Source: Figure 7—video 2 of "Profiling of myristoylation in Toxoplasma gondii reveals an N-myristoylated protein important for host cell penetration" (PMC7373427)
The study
The authors catalogue lipid-modified proteins in Toxoplasma tachyzoites, then study one of them, the microneme protein MIC7, using an inducible knock-out line in which rapamycin removes a floxed, HA-tagged copy of the gene.

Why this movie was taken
It is one of four live recordings comparing how tachyzoites of different genetic backgrounds behave at host cells. Here the tachyzoites are from the inducible knock-out line treated with rapamycin (MIC7 deleted, no complementing copy). The host is a human U2OS cell stably expressing GFP-GPI, a plasma membrane reporter. The parasites carry no described fluorescent label. Two panels show the same field: bright-field on the left, GFP-GPI in greyscale on the right. Spinning-disk confocal microscope, temperature and CO2 controlled. The printed clock (minutes:seconds) runs from 00:00 to 03:56; the frame interval is not stated, and many frames in the file are repeats. Scale bar 5 µm.

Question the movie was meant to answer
How does a tachyzoite without MIC7 behave when it meets a host cell, and what does the host plasma membrane do meanwhile?

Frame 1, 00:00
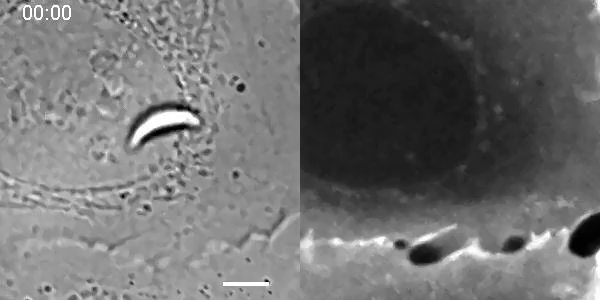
A *Toxoplasma* tachyzoite is poised at the surface of a U2OS cell. This crescent-shaped cell, about 8 µm long here, normally glides and invades head first. Micronemes at its apical end release adhesins, an actin-myosin motor under the parasite membrane pulls against them, and rhoptry proteins build a ring-like moving junction with the host. In other work, the parasite drives itself through that junction in roughly half a minute, folding host plasma membrane inward to form the parasitophorous vacuole. Some GPI-anchored host proteins can pass into the vacuole membrane, so GFP-GPI should report indentation, wrapping or entry. This parasite lacks MIC7, a microneme protein, and the test is which step, if any, suffers.

At time zero the tachyzoite appears to be outside the cell, lying over the edge of the host nucleus as a highly refractile crescent. No GFP-GPI outline, pit or dark imprint matches its position, so the host membrane shows no detectable response in this focal plane. The nucleus excludes the reporter, while a ragged bright seam below it is probably where two host cells meet or overlap, with gaps between them. Which parasite end is apical, and how firmly it is attached, cannot yet be told.

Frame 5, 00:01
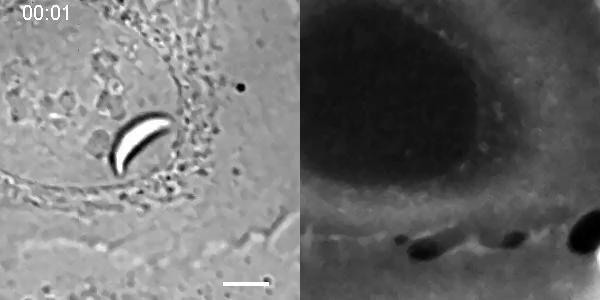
The tachyzoite is gliding. In about a second it advances roughly 3 µm along its own curve, and now lies wholly over the host nucleus. The end nearer the nuclear centre leads and the other follows almost the same arc, so the leading end is probably apical. Drift would tend to carry the cell sideways, whereas this track fits circular gliding, in which surface adhesins are gripped by the host and drawn rearward by actomyosin; other tachyzoites do this at about 1–3 µm/s. If so, losing MIC7 has not abolished secretion of adhesins, traction or motor function.

Movement is not entry: the crescent keeps its length and shows no constriction of the kind a moving junction makes, and GFP-GPI forms no pit or rim along it. The cell-cell seam looks dimmer, but the nuclear border and nucleoli have sharpened at the same time, so a focus shift is likelier than membrane loss.

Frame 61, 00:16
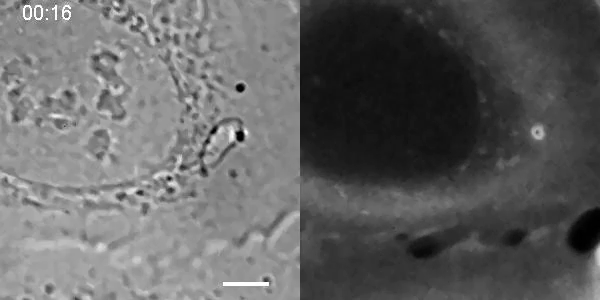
The MIC7-deleted tachyzoite has changed from gliding to apical engagement. It swept counterclockwise round the edge of the nucleus at about 1–4 µm/s with the same end leading, strengthening the case for motor-driven circular gliding with an apical lead, then stopped by 00:10 beside the nucleus. Since then its leading tip has stayed fixed while the rear of the body shortened and broadened in outline, probably because the cell has tilted or contracted rather than entered.

A focal GFP-GPI signal appears at that tip within about a second of its arrival, a dark refractile dot follows a moment later, and by 00:16 the signal is a ring about 1.5 µm across with a dim centre. The host plasma membrane is therefore reorganising at one point of contact, probably as a fold or collar around the apical end, seen end-on. This could mark an early moving junction, but a small host membrane bleb or vesicle would look similar. The parasite shows no travelling constriction, and GFP-GPI does not outline its body, so entry is not established.

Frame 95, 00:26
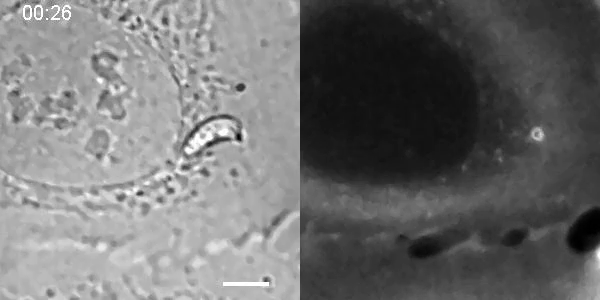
The MIC7-deleted tachyzoite is held at its apical tip but is not moving inward. The tip stays at the GFP-GPI ring while the body flexes into a tighter curve by about 00:22, its rear swinging roughly 25° toward the nucleus. By 00:26 the cell has straightened into a crescent about 7 µm long. This pivoting suggests a firm apical attachment, with the free body bent by its own cytoskeleton and motor or by loose adhesive contacts. The recovered length supports the earlier view that the shortening was tilt or contraction rather than entry.

The host membrane ring keeps its size and place, with some flicker, so the local reorganisation is stable and stays coupled to the tip. That makes an early junction or apical collar somewhat likelier, although a bleb caught there could look the same. In other work, penetration takes about half a minute; here, after at least 10 s, no constriction has travelled along the body and no GFP-GPI sheath surrounds it. The parasite is probably paused between attachment and penetration, but wild-type parasites can pause too, so this alone does not implicate MIC7.

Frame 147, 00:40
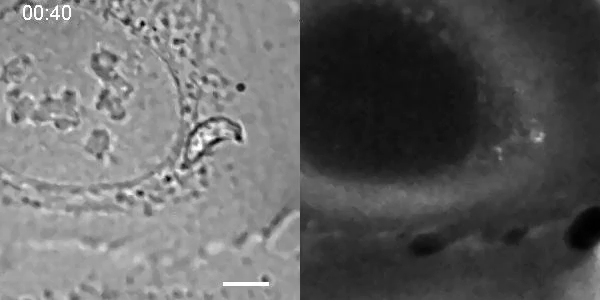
The MIC7-deleted tachyzoite stays docked at its apical tip without penetrating, while the host membrane at that tip loses its tidy form. The tip holds its place, the rear settles slightly closer around the nuclear edge, and the body remains about 7 µm long with no travelling constriction. Arrest at the tip has now lasted about 30 s, roughly the time a full entry takes in other work.

The GFP-GPI ring starts to fill and become lopsided by about 00:30, and by 00:40 it is an irregular cluster. The host membrane there is probably folding or ruffling around the apex, although a collapsing bleb remains possible. The filling began before the focus shifted at about 00:36, so focus alone does not explain it.

By 00:40 a faint dark patch lies under the body, between the cluster and some bright host puncta. It could be the first dent under the parasite, but the refocusing may have revealed it, and the puncta were present earlier. Entry remains unproven.

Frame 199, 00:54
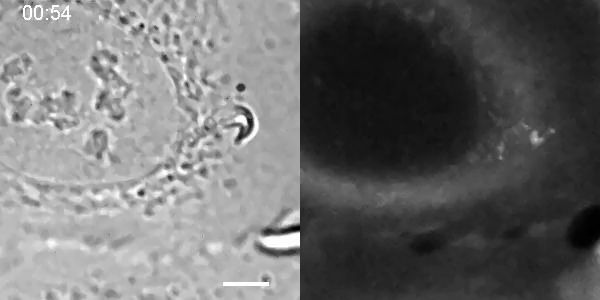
The MIC7-deleted tachyzoite is pivoting on its docked apical tip, and the host membrane beneath it is reorganising more widely. Its rear pulls away from the nuclear edge from about 00:42 and loses contrast, leaving by 00:54 a refractile crescent about 4 µm long around the contact and a faint trace of the rest. The body has probably tilted or twisted about its apex. Steep entry would also bring the rear toward the contact, but no constriction is visible. The shortening begins before the nuclear border softens, so focus explains only part of it.

The GFP-GPI ring had re-formed by 00:42, so the disorder noted at 00:40 was partly transient. By 00:49–00:52 a thin arc links it to the nearby puncta along the body's concave side, then breaks into clumps and short branches. This suggests host membrane folding along the parasite, though not a closed vacuole.

A second refractile cell, probably another tachyzoite, arrives near the host-cell gap.

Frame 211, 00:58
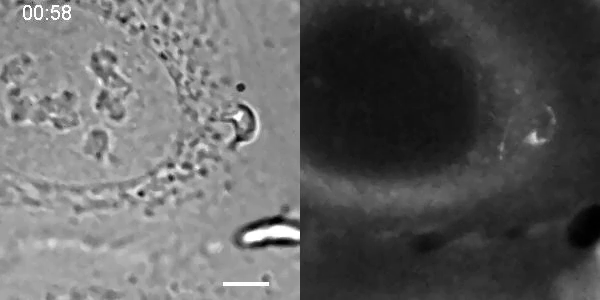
The host plasma membrane is now lining the body of the docked MIC7-deleted tachyzoite, not just its apical contact. From about 00:57 a thin GFP-GPI arc extends from near the bright cluster at the tip, and by 00:58 it follows the crescent's convex edge for about 4 µm. This is the first host membrane outline to match the body, so wrapping or early entry becomes likelier.

The parasite bends sharply meanwhile. Its docked half turns across the old body axis while the rear still trails toward the nucleus as a pale, shrinking arm, roughly at a right angle, and the docked end narrows to a dark tip that stays at the cluster. The bend may come from the parasite's own flexing against a fixed apex or from host membrane pushing on it. Its interior turns greyer; partial enclosure in host cytoplasm could lower its contrast this way, but tilt or a slight focus change could too. Another faint GFP-GPI line lies nearer the nucleus, yet the two do not join into a closed vacuole. An external ruffle hugging the parasite would look similar, and no constriction has travelled along it.

The second refractile cell advances about 2–3 µm with a slight swing, without evoking a visible GFP-GPI response.

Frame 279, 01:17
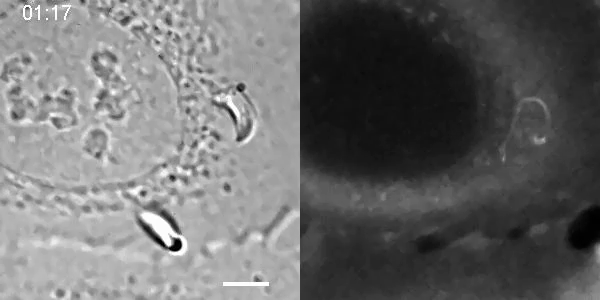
The host plasma membrane now forms a nearly complete hoop around the MIC7-deleted tachyzoite, closed over its rear and open at its apex. Between 00:58 and about 01:07 the pale rear arm shortens and swings round from the nuclear side into line with the docked half, while the narrow dark tip stays at the GFP-GPI cluster. The parasite has therefore probably straightened on a held apex, and is now about 6 µm long. By 01:00 the two GFP-GPI lines join over the rear end; by 01:17 they form a smooth arch, following the convex side closely but standing off the concave side and gaping below, while the contact cluster shrinks and dims.

In the control recordings of head-first entry, the membrane pocket closes ahead of the apex and fits the body snugly. Here it closes over the opposite end, which favours a host fold or ruffle thrown over the distal body. Such folding is known around motor-deficient tachyzoites held at their apex (PMC5101828), though nothing here shows that this parasite's motor has failed. Passage of the apex through the ring would also leave a pocket closed away from the cluster, but the rear arm joins the body well away from the cluster and not through it, so I think this less likely. Depth is not resolved.

The second cell, clearly a crescent-shaped tachyzoite, travels about 12 µm, appearing end-on at 01:13 before lying flat again, probably by helical gliding or brief upright pivoting. It stays highly refractile for most of the way and evokes no GFP-GPI outline, so gliding alone does not remodel host membrane this way.

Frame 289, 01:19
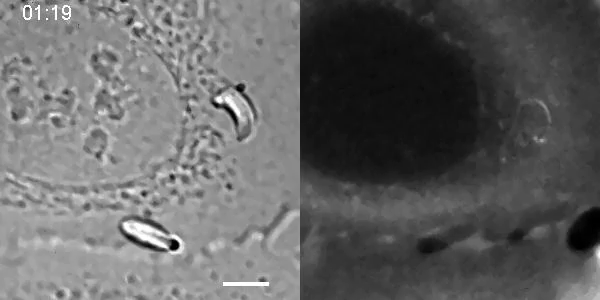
The second tachyzoite is pivoting on one end. Its dark tip stays fixed near the gap between host cells while the free end swings about 15–20° away from the nucleus, fastest in the first second. The body also gains about 1 µm in apparent length, so it is probably lying flatter as it turns. Anchorage at one pole, with the motor or flexing of the body moving the rest, explains this better than drift. Which pole is held is unclear, so this could be apical attachment or a brief pivot on the rear during motility. GFP-GPI forms no ring or sheath at this cell, so I see no sign that it has begun entry.

The first tachyzoite holds its place within the host membrane hoop. The convex arc persists, but the concave-side limb, still visible at 01:18, fades to fragments by 01:19, and the contact cluster resolves into puncta. Nucleoli blur at the same moment, so a focus shift may explain this; it does not show that the pocket has opened or sealed.

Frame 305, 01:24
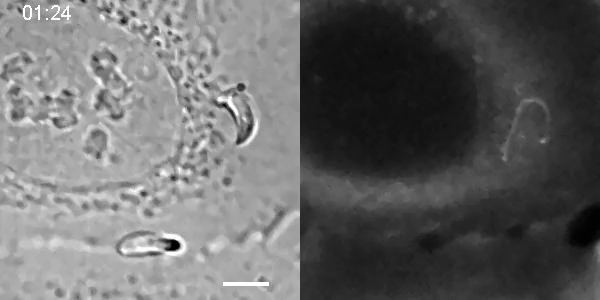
The host plasma membrane holds a loose, open pocket around the first MIC7-deleted tachyzoite rather than a snug, sealed vacuole. The faded concave-side limb is faint but continuous again by 01:20. It then sharpens into a nearly straight line about 7 µm long, ending in the puncta seen earlier. Its quick return as the nucleoli sharpen supports a focus change, not loss of membrane. The limb stands about 2 µm off the body and runs past its pointed apical end. The convex limb still hugs the parasite and ends in a compact GFP-GPI spot near that tip. Because the limbs stay about 5 µm apart at the base, a broad fold or partial envelope over the rear of the body fits better than completed entry; a closure outside this plane remains possible.

The second tachyzoite swings about 20° further on its held end, mostly by 01:22, then stops roughly parallel to the host-cell border. Its body pales, perhaps through tilt or focus, and GFP-GPI still shows no ring or sheath there.

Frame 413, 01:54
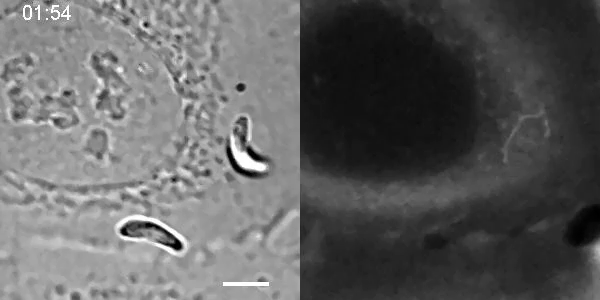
The first MIC7-deleted tachyzoite loses its apical hold and swings that end out, while its other half stays under the host membrane fold. The docked end stays beside the compact GFP-GPI spot until about 01:29, then slides off toward the nucleus, about 3 µm by 01:34, as the spot fades. It turns strongly refractile by 01:38 and swings away from the nucleus by about 5 µm before slowing after 01:49. That end has probably lifted off the cell, turned by motor activity or body flexing about a pole still held in the fold. Followed by continuity, the freed end is the apex and the held one the rear.

The covered half, about 3.5 µm long, stays low in contrast beneath the GFP-GPI arch. The arch follows this upper end by about 2 µm as it slips toward the opening and becomes angular, so it seems to be pulled or relaxing rather than deepening. A sharp change in contrast along the body also marks the junction in parasites entering normally, but there the covered part is the front and lies in a snug closed sac. A fold holding the rear is therefore likelier than a stalled head-first entry, though the ends are judged from outline alone and a junction at the boundary is unproven.

The second tachyzoite finishes its swing by 01:34, then lies still. Its contrast reverses, probably by settling flat, and no GFP-GPI outline appears.

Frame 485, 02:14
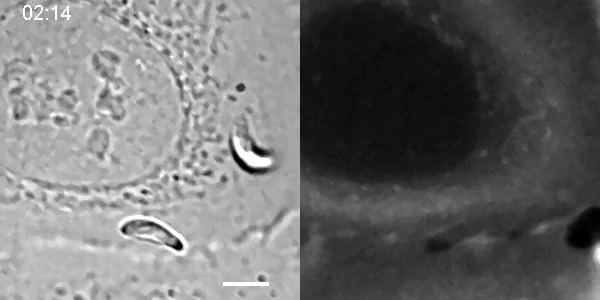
The first MIC7-deleted tachyzoite has stalled, half under the host membrane fold and half apparently outside it. From 01:54 to 02:10 the boundary between its two halves barely moves and no constriction travels along the body. The strongly refractile free end only creeps about 0.5 µm further away from the nucleus. One pole is probably still held in the fold while propulsion is weak or absent, but a motor straining against a firm grip would look similarly still.

The GFP-GPI arch keeps its place while its outline alternates between angular and rounded, suggesting flexible membrane that is neither deepening nor closing. One limb still stands off the parasite, which favours a loose fold over a snug vacuole. By 02:14 the arch has almost vanished and the covered half has blurred, but the nucleoli and second tachyzoite change contrast too, so a focus shift is likelier than collapse of the fold.

The second tachyzoite stays put, with no GFP-GPI outline.

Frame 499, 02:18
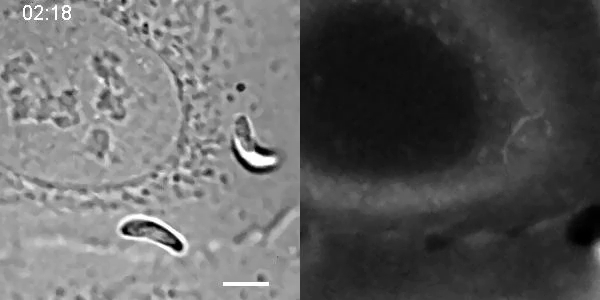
The host membrane fold has not collapsed. The GFP-GPI arch begins to return by 02:15, and by 02:18 its nuclear-side limb is a continuous line about 6 µm long. The covered half of the MIC7-deleted tachyzoite and the nucleoli sharpen over the same seconds, which supports the focus shift I suspected at 02:14.

The arch meets the parasite's upper pole, but its nuclear-side limb diverges to stand 2–3 µm off the body, and only a short fragment marks the other side. The host membrane therefore seems to be tented or folded from a contact at that pole, rather than drawn tightly around the parasite as in a vacuole. The parasite stays stalled, its free end shifting no more than about 0.5 µm. The two halves now meet at a clear kink. This could be a bend out of the plane or a stationary junction, but it does not travel along the body and no GFP-GPI ring marks it.

The second tachyzoite remains still, without a GFP-GPI outline.

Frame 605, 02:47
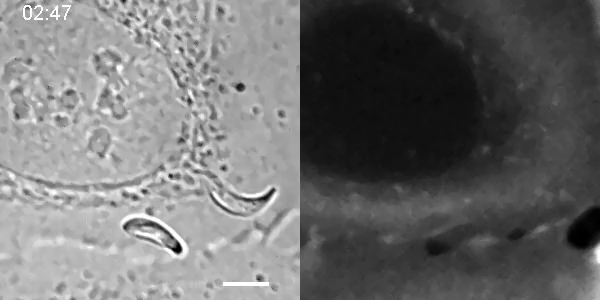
The first MIC7-deleted tachyzoite backs out of the host membrane fold in steps, pivots on its held pole, then lets go and glides away. Between 02:18 and 02:19 the covered, pale part shrinks from about 3.5 to 1.7 µm as the boundary shifts toward the held pole. A small pale cap behind a narrow neck then persists, with GFP-GPI along one side, and shortens to under 1 µm by 02:28. The neck could be a junction or a tight membrane collar slipping off; flattening of the lifted half may exaggerate the first step. Free of most of the fold, the body sweeps clockwise about the held pole at 02:26–02:28 and again at 02:30–02:33, rising end-on between. In other work, clockwise turning upright on the posterior end is twirling (PMC3906025).

The held pole stays within about 0.5 µm until 02:37. It then trails as the parasite moves about 6 µm by 02:41 and curves counterclockwise past the perinuclear granules, the formerly free end leading as a dark, narrow tip. Since tachyzoites glide apex first, the fold probably held the rear, and motor and adhesion still work. The contact ended without completed entry.

The arch outlasts the pivot, thins after release, and fades sharply at 02:44–02:45 as focus changes, leaving only a faint arc. A faint strand behind the parasite has no GFP-GPI counterpart, so a membrane tether is unproven. The second tachyzoite stays put.

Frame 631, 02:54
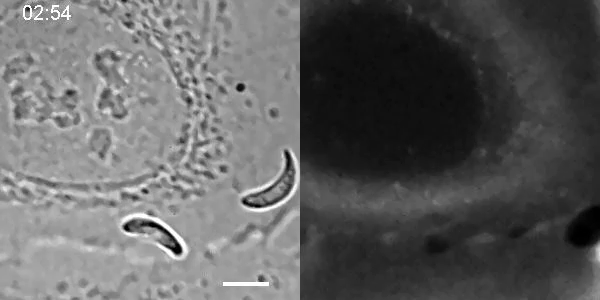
The first MIC7-deleted tachyzoite resumes gliding after a near-pause, leaving a faint host membrane fold at the site it left. Until about 02:53 the parasite creeps only about 1 µm beyond the perinuclear granules, its rear half paling, perhaps because it is tilting or lifting. Within the next second it advances roughly 2.5–3.5 µm, its dark tip still leading along the same curve, and its whole body regains contrast. This stop-and-go is probably surface adhesions holding and then releasing while the motor keeps pulling. The faint strand behind it is gone by 02:50, about 3 s before the burst, so a snapping tether is a poor explanation for the release.

GFP-GPI forms no outline at the gliding cell. At the old contact a dim arc remains where the fold was, and it strengthens a little as focus shifts again at 02:54. The fold has therefore weakened, but part of its apparent loss at 02:45 was optical, and the host membrane has not yet fully relaxed.

The second tachyzoite stays put, without a GFP-GPI ring or sheath.

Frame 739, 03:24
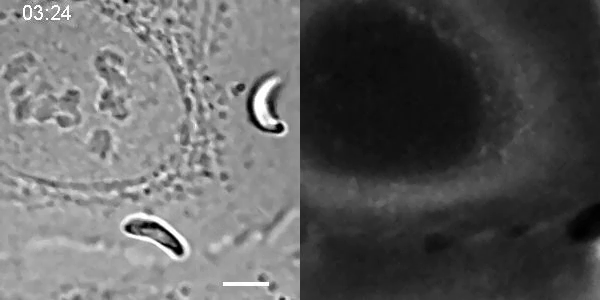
The first MIC7-deleted tachyzoite goes from circular gliding to turning on its rear. By 02:59 it has advanced about a full body length along its arc, at roughly 1.5 µm/s, so its rear sits where its leading tip had been. From about 03:04 that rear end stays anchored within roughly 0.5 µm, as a compact dark tip, while the strongly refractile body lifts off and sweeps round it. It rises end-on at 03:10, comes down pointing away from where it rose by 03:11, then the free apical end turns clockwise, past the nuclear side by 03:15 and on by more than 90° more by 03:24. The pass at 03:10 is too foreshortened to follow, but the whole circuit takes about 20 s. This resembles the twirling described in other tachyzoites, which rotate clockwise upright on the posterior end but glide in counterclockwise circles (PMC3906025), as this one just did. The same motor probably drives both, with adhesion now confined to the rear, so neither behaviour appears to need MIC7.

GFP-GPI forms no ring or fold at the pivot: rear anchorage here does not visibly remodel host membrane. A faint straight remnant of the earlier fold persists at the old contact. The second tachyzoite stays put, and another refractile cell, probably a tachyzoite, passes briefly at the edge of the field.

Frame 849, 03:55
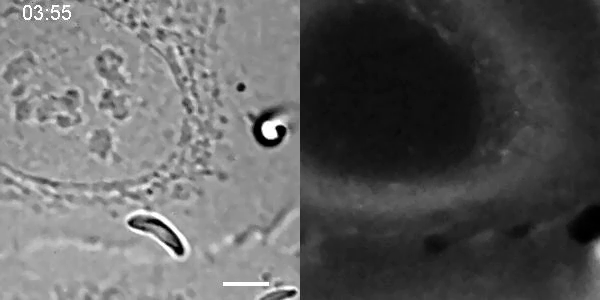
The MIC7-deleted tachyzoite keeps twirling on its rear, alternately lying low and standing upright, and does not return to engaging the host head first. The compact dark tip stays within about 0.5 µm throughout. The body lies flat and pale at 03:26–03:31, drops to the nuclear side by 03:33, and sweeps clockwise until about 03:43. It then rises end-on, comes down toward the host-cell border by 03:46, and sweeps clockwise again past the nuclear side by 03:53 before standing upright at 03:55. Every sweep that can be followed is clockwise, as at 03:24; the upright passes between them are too foreshortened to follow. The body shrinks from about 7 µm to a curl 3–4 µm across because it is seen nearly end-on, not because it enters. One small adhesive patch is probably holding against motor torque.

GFP-GPI forms no ring or fold at the anchor, and a short, dimming remnant of the earlier fold still lies at the old contact. The second tachyzoite stays put, and a third crescent-shaped one comes partly into view. No completed entry is seen in nearly four minutes. Motility, anchorage and transient host contact persist without MIC7, but a defect in penetration needs comparison with the other recordings and counts.

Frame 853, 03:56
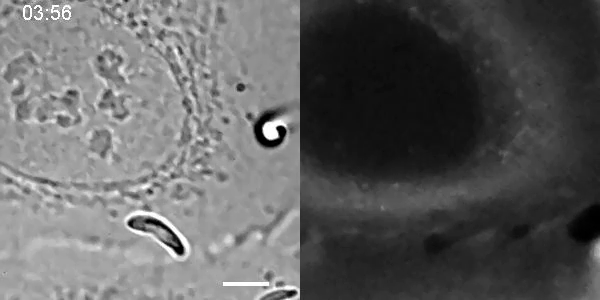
The MIC7-deleted tachyzoite holds its upright, curled posture on the same anchor over this last second, with no detectable turn. One second is short compared with the changes in posture seen since 03:35, so this could be a brief hold within twirling, and it does not show that the motor has stopped. The cell stays strongly refractile, and GFP-GPI forms no ring, pit or fold beneath it, so the recording ends with this parasite apparently outside the host.

The second and third tachyzoites also stay put without a GFP-GPI outline. Host granules beside the nucleus shift slightly, probably through ordinary organelle movement, and the reporter's perinuclear haze and puncta look a little stronger, a change small enough to be focus or flicker and not a membrane response to the parasite. Nothing here changes the earlier reading: contact and motility persist without MIC7, but completed entry is not seen.

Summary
A *Toxoplasma* tachyzoite moves by pulling surface adhesins rearward with actomyosin, and normally enters head first through a ring-like junction with the host. Here the MIC7-deleted tachyzoite glided counterclockwise at about 1–4 µm/s (00:00–00:10), then docked by its leading, apical tip. A GFP-GPI ring about 1.5 µm across formed there and was disordered at 00:40. The parasite bent sharply on the held tip (00:58), and host membrane lined its body, then arched over its rear by 01:17 as a loose, open fold. The apex let go at about 01:30 and swung out, leaving about 3.5 µm of the other half under the fold. The covered part shrank abruptly at 02:18–02:19 and was under 1 µm by 02:28; the cell pivoted on its held pole, probably the rear, and released at about 02:37–02:41. It glided on, then twirled clockwise on its rear from about 03:04 to the end. The fold weakened but left a faint trace. A second tachyzoite arrived at about 00:54, moved, then lay still from 01:34 without evoking a GFP-GPI outline.

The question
This movie answers the question partly. A tachyzoite without MIC7 glides, docks by its apex for over a minute and stays in contact for over two, yet ends apparently outside the host (00:01, 00:16, 02:47, 03:56). In the two control recordings, MIC7-HA and wild-type-complemented parasites enter in about 20 s, inside a snug pocket that closes ahead of the apex. Here the ring at the apex never grows into such a pocket; instead host membrane folds loosely over the body and relaxes incompletely (00:16, 01:17, 01:24, 02:54). The movie cannot fully separate withdrawal from a stalled entry and release from an external ruffle, because there is no junction or polarity marker, depth is limited and focus shifts. Nor can one engaged parasite show that MIC7 loss is the cause; that needs counts.

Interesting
1. The host fold closed over what seems to be the parasite's rear (01:17), and the end freed later led the glide away (02:41). This fits a host ruffle over a parasite that docked but did not penetrate; similar folds surround motor-deficient tachyzoites (PMC5101828). I am confident of the release, moderately of the polarity. An apical marker, RON4 and host actin labels with fast z-stacks, in MIC7-deleted, complemented and control parasites, would test it.

2. The ring at the tip lost its tidy form before membrane spread along the body (00:16–00:58). A junction may have started but failed to hold, though a bleb or focus change could mimic this. Confidence is low. Imaging RON4 with GFP-GPI, plus a rhoptry secretion assay, would test it.

3. The parasite swept clockwise on its held pole before release (02:26–02:33) and again on its rear afterwards (03:04–03:56), without re-engaging head first. Motor and rear adhesion seem intact, so any defect probably lies in turning apical contact into entry. It may have spent its apical secretions, but that is speculative. Longer tracking of many parasites with a rhoptry-injection reporter would show whether they can try again.

